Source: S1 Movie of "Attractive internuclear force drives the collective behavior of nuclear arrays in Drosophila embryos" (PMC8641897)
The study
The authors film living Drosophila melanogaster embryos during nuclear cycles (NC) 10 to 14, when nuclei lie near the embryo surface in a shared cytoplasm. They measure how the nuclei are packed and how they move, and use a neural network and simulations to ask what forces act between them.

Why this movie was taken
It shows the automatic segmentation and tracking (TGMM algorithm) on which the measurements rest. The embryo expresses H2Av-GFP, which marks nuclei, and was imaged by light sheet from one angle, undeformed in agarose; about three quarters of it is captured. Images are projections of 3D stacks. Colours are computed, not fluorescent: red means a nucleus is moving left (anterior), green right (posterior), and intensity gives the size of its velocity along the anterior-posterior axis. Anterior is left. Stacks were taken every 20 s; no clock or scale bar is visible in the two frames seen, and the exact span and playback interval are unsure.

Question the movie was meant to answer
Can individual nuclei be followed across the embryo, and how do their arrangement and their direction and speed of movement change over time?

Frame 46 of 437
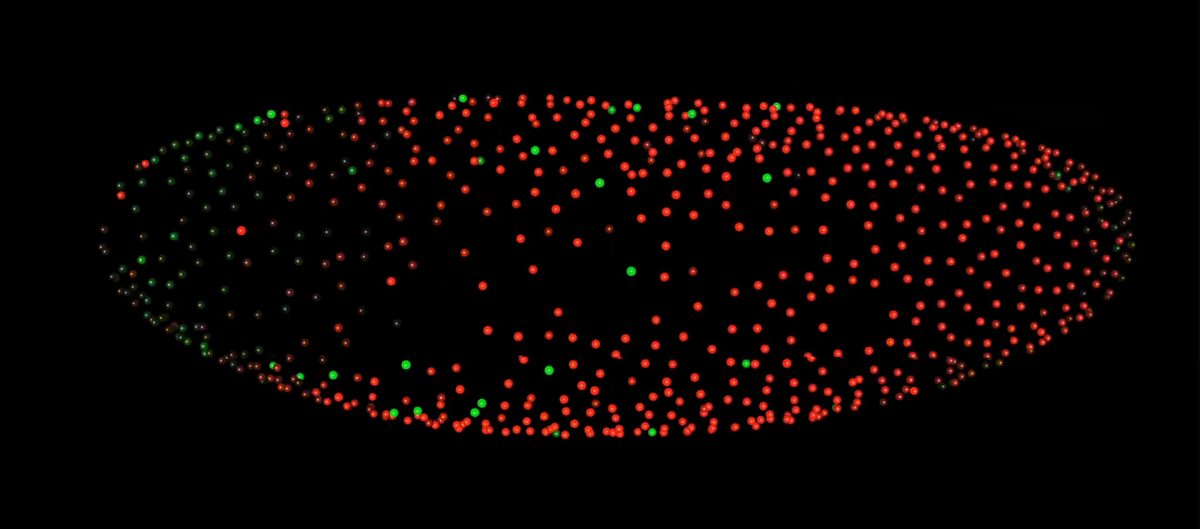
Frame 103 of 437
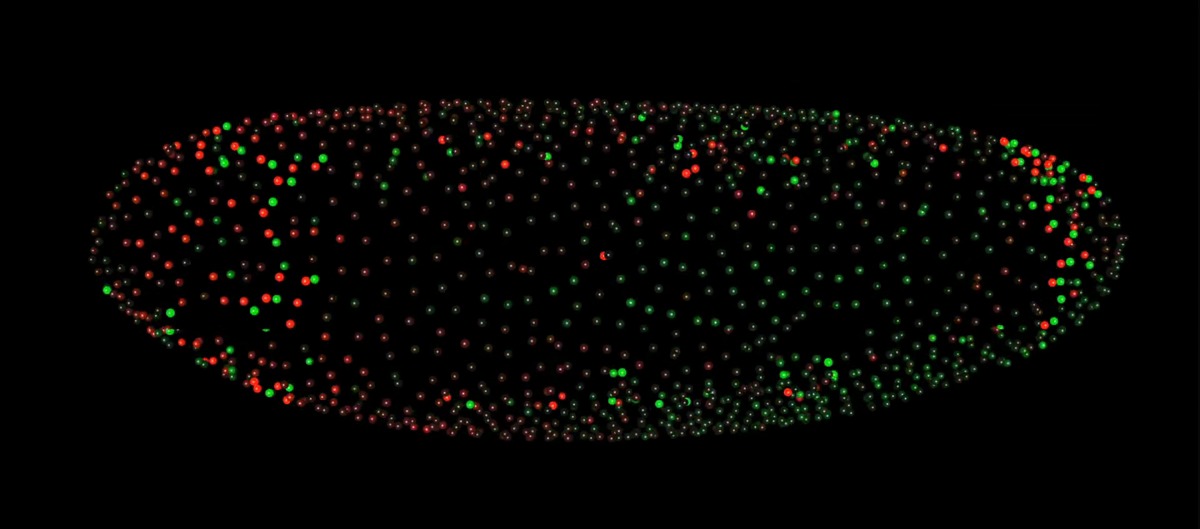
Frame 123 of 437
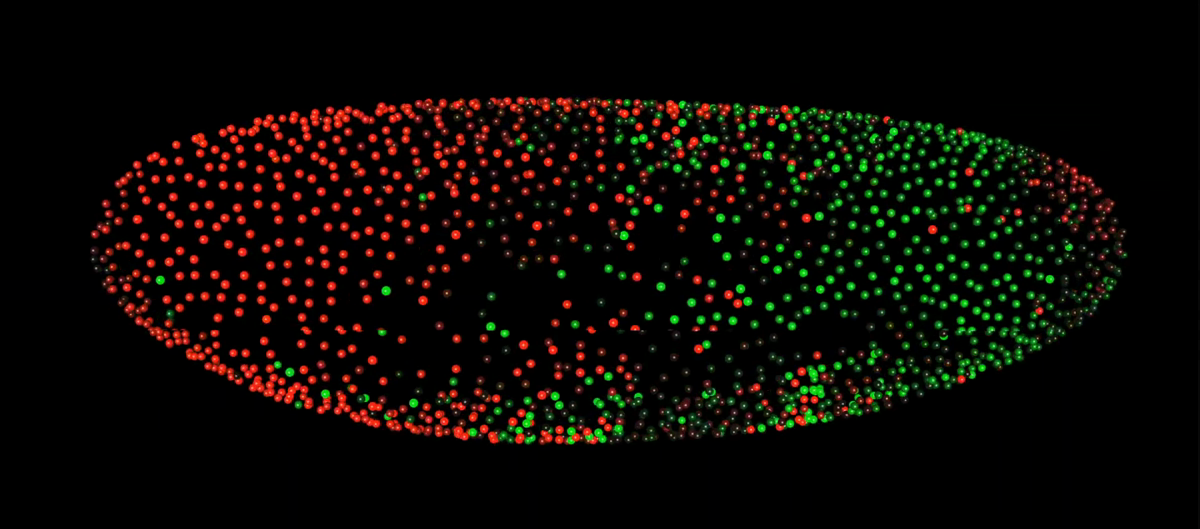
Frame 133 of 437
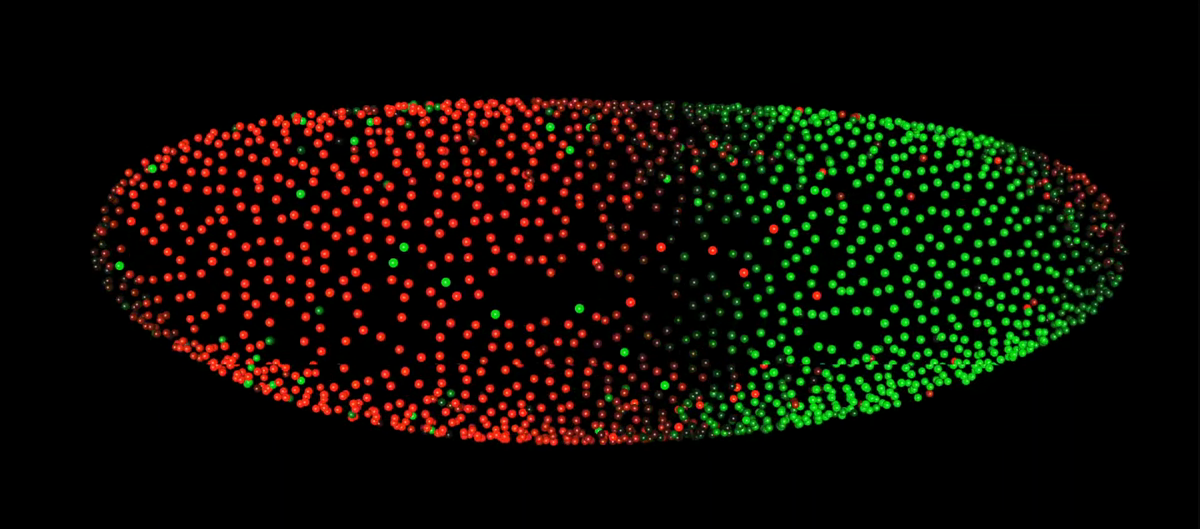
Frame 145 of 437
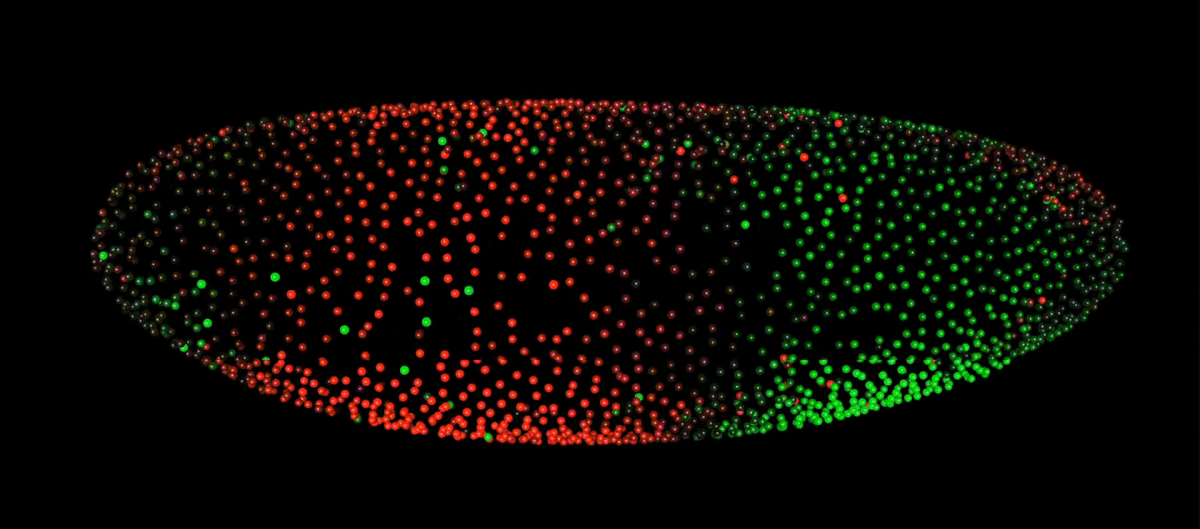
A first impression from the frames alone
The still line between the two sheets moves anteriorly each cycle but stays nearly fixed within a cycle. Seen: by eye, as a fraction of embryo length from the anterior end, the line lies at about 0.70 (frame 38) and 0.66 (frame 63) in round one, 0.56 (133) and 0.57-0.59 (155-176) in round two, and 0.35 (358) and 0.38 (399) in round three. The parting and meeting positions therefore nearly match within each round, while the line crosses about a third of the embryo over three rounds. The lead in division changes in step: anterior first, then both poles close together, then posterior first. The pole that divides first ends up with the longer moving sheet. Inference: the still line may be set by the relative timing of the two waves and remembered by the strained array until recoil, rather than being fixed by anatomy. The notes describe shifts between single rounds but not this ordered series. One embryo gives only three points.

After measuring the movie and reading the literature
Still line follows which pole divides first
In this fly embryo the line between nuclei moving to opposite ends shifts from about 70% to about 35% of embryo length over three divisions, in line with which end divides first, a relation the authors already plot and simulate.

Two tests that the cause would need cannot be run here: changing the lag between poles, and repeating in a second embryo. Everything measured comes from three rounds of one embryo.

In the early fly embryo, nuclei share one cytoplasm and divide in waves from the two poles. After each division they slide toward the poles and partly return. The first reader saw that the still line between the two sheets lies further forward each round yet holds its place within a round, and proposed that the timing of the two waves sets it.

The forward shift of the parting line is seen in 3 of 3 rounds, at about 0.71, 0.57 and 0.34 of embryo length, and again in the authors' speed plots of apparently the same embryo. Fixity is seen in 1 of 3 rounds. In rounds one and three the return boundary is a moving front that only ends near the parting position.

The stepwise order of leads is not shown. Rounds one and two have similar, weakly resolved anterior leads, and round one's interval includes zero; round three has a posterior lead of about 1.3 minutes. S1 playback looks uneven, so its frame counts mislead.

I then asked whether the last nuclei to divide lie at the line. With ridge tracking, checked on synthetic waves, they lie at 0.68, 0.57 and 0.41. That is close in 2 of 3 rounds. In round three the line sits anterior of the meeting point by about 0.07, or more by the earlier fit (0.48), and two of the lower-strip measurements were unreliable. So the line goes with the meeting region, but not exactly.

A strain memory is untested. All 3 simulations part and meet at mid-embryo, including the repulsive one the authors reject, so coincidence does not choose between mechanisms.

The central idea is in the source paper. It describes a standing wave with a mid-embryo node, states that the node shifts away from the leading pole, and plots position against time difference over about 67 to 34% for embryos and simulations (Fig 5A). Fig 2D shows the three-round shift; Fig 1 shows only the middle round, and Fig 4C the symmetric simulation. The nearest other paper opened reports two waves that need not start together and slow each cycle.

What remains is whether the lead changes in a regular order over cycles, and why the line in round three is offset. One embryo answers neither. Low interest.

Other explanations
1. Drift with cycle number whichever pole leads: about 12%. Not separable in one embryo, since only one round is posterior-first. Against: the source's pooled embryos and imposed-lag simulations move the node by lag.

2. The line is set by the balance of forces around the late zone, not exactly by the meeting point: about 10%. For: the round 3 offset of about 0.07-0.14 anterior of the meeting point. Against: close match in rounds 1 and 2.

3. Fixed anatomy: about 1%, since the line moves about 0.37 between rounds.

4. Display or tracking artefact: about 2%. Tracker errors and duplicate frames exist, but S2 gives the same positions.

Separately, the reader's 'memory in a strained array' is untested. All 3 simulations, including the repulsive one, give coincident parting and meeting lines, so coincidence does not discriminate. The moving reversal fronts in rounds 1 and 3 suggest local timing rather than one global recoil; that is inference.

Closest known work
Nearest: PMC8641897, the source (opened). Same: the node and its dependence on which pole leads, with experiment and simulation. Differs: does not label points by cycle, and plots raw lag, not lag relative to wave speed.

PMC3813724 (opened). Same: two wavefronts from the poles that need not start together, with collective long-axis nuclear displacement following the same wavefront pattern; wave speed falls each cycle. Differs: no node position against lag in the parts read.

PMC9259616 (not opened; abstract only): nuclear speed and density in a cricket.

Ref 3 of the source, on the yo-yo motion, was not found in the searches and not read.

Left as new: only the order of rounds in one embryo, and the round 3 offset between line and wave meeting point, neither established.

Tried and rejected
- Nuclear-count half-rise as division clock: noisy, missing values in mitosis 11.
- Automatic two-branch fit: failed for mitosis 13 (crossing at -0.06); strip fits also unstable for mitosis 11 and 13.
- Hand-windowed fit on S2: round 3 meeting point 0.48 (0.43-0.55), which disagrees with the line at 0.30-0.35. Repeated with continuous ridge tracking, giving 0.41; the gap narrowed but did not close.
- Ridge tracking by strip: round 1 lower and round 3 lower unreliable.
- Lags in S1 frames: dropped because playback looks uneven.
- Simulations as a test of strain memory: not discriminating.

